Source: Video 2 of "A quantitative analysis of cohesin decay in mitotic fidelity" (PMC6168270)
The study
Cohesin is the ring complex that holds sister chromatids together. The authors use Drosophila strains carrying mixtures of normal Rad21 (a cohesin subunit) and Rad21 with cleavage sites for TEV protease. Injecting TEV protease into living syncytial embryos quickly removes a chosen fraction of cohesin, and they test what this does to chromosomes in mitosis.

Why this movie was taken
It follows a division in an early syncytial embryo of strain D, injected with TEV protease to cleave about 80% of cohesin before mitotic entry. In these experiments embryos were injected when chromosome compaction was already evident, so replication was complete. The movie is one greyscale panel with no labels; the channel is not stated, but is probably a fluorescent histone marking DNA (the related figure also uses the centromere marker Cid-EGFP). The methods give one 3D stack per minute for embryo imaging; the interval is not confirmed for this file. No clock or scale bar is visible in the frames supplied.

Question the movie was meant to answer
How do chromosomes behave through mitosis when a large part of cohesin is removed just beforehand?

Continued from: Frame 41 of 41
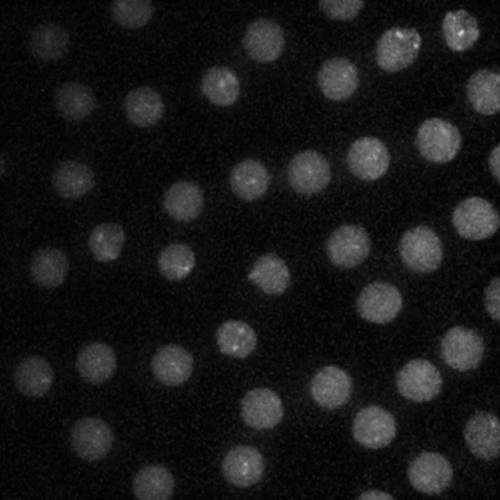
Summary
In this syncytial embryo, a shared cytoplasm drives the nuclei through mitosis in a wave, while residual cohesin should resist spindle tension until separase cuts it. At frame 1, nuclei were in prophase, with leading chromatin more compact. By frames 6–12, leading chromosomes had shortened into ragged prometaphase clusters with splayed arms, mostly without compact plates. Sister release was under way at the leading edge by frames 11–12, crossed mid-field by frames 16–20, and reached the last visible sets by about frame 29. Each set typically loosened into strands or a hollow barrel, then split within one or two frames. Chromatids moved poleward with trailing arms, then merged into smooth telophase masses, probably as Cdk1 activity fell. The sheet drifted toward the lagging side, reversed around frames 14–15 as anaphase took hold, and turned back after frame 34; in other fly embryos such displacements follow the metaphase and anaphase waves (PMC3813724). A few of the latest sets showed bridges or pieces of chromatin in the gap around frames 27–31, which broke or were drawn back by frames 34–41. By frame 41, nuclei were mostly round and decondensed. If the unconfirmed one-minute interval applies, as it does on the clock of the paper's other movie, this movie spans about 40 minutes.

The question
The movie answers partly. After the reported removal of about 80% of cohesin, chromosomes condensed but rarely formed a plate-like bar (frames 8–12, 18–19). Jutting arms alone do not show a defect: in the paper's other movie, control chromosomes without anaphase for 20 minutes also extend arms, but their centromeres stay in a tight cluster, whereas centromeres in two strain D nuclei spread about 1.3 times as wide across the cluster and 1.4–1.5 times along it. Most sets here nevertheless stayed together until a rapid split into two groups that followed the wave (frames 12–21, 25–29). From contraction to release took about 7–14 frames in 17 followed sets, so wholesale early scattering or prolonged arrest was not seen. This suggests that residual cohesin linked most sisters until anaphase. Bridges and fragments appeared late (frames 27–34), and two mottled nuclei remained at the end, but most nuclei regained round shapes. The movie does not show cleavage efficiency, sister pairs, centromeres or chromosome counts, and has no control of its own, so the defects' cause, early loss of individual pairs and accurate segregation remain unproven.

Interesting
1. Many sets open into a ball or hollow barrel just before splitting (frames 12, 19, 25). Sisters may lose arm cohesion together before moving poleward, or chromosomes may lie around a hollow spindle. I am confident of the shape, but not its cause. Imaging Cid-EGFP, tubulin and a separase sensor with and without TEV would separate these.

2. Sister release spread more slowly than chromosome contraction: the followed sets contracted over about six frames but released over about eleven, and neighbours sometimes released out of order, as with the plate-like bar at frame 19. In untreated embryos, metaphase and anaphase onsets follow the same wave pattern (PMC3813724). Local checkpoint signals, uneven TEV spread or a slower release wave could explain the difference, with moderate confidence in the timing and low confidence in the cause. Imaging Mad2 or BubR1, repeating in checkpoint mutants and timing uninjected embryos would test it.

3. Clear bridges appeared in late-dividing sets whose daughters were already smoothing (frame 29). Exit imposed through the shared cytoplasm may leave less time to clear tangles. Confidence is moderate for the timing and low for the cause, given the few examples. A Cdk1 sensor, topoisomerase II inhibition and comparing bridge frequency with wave position could test it.

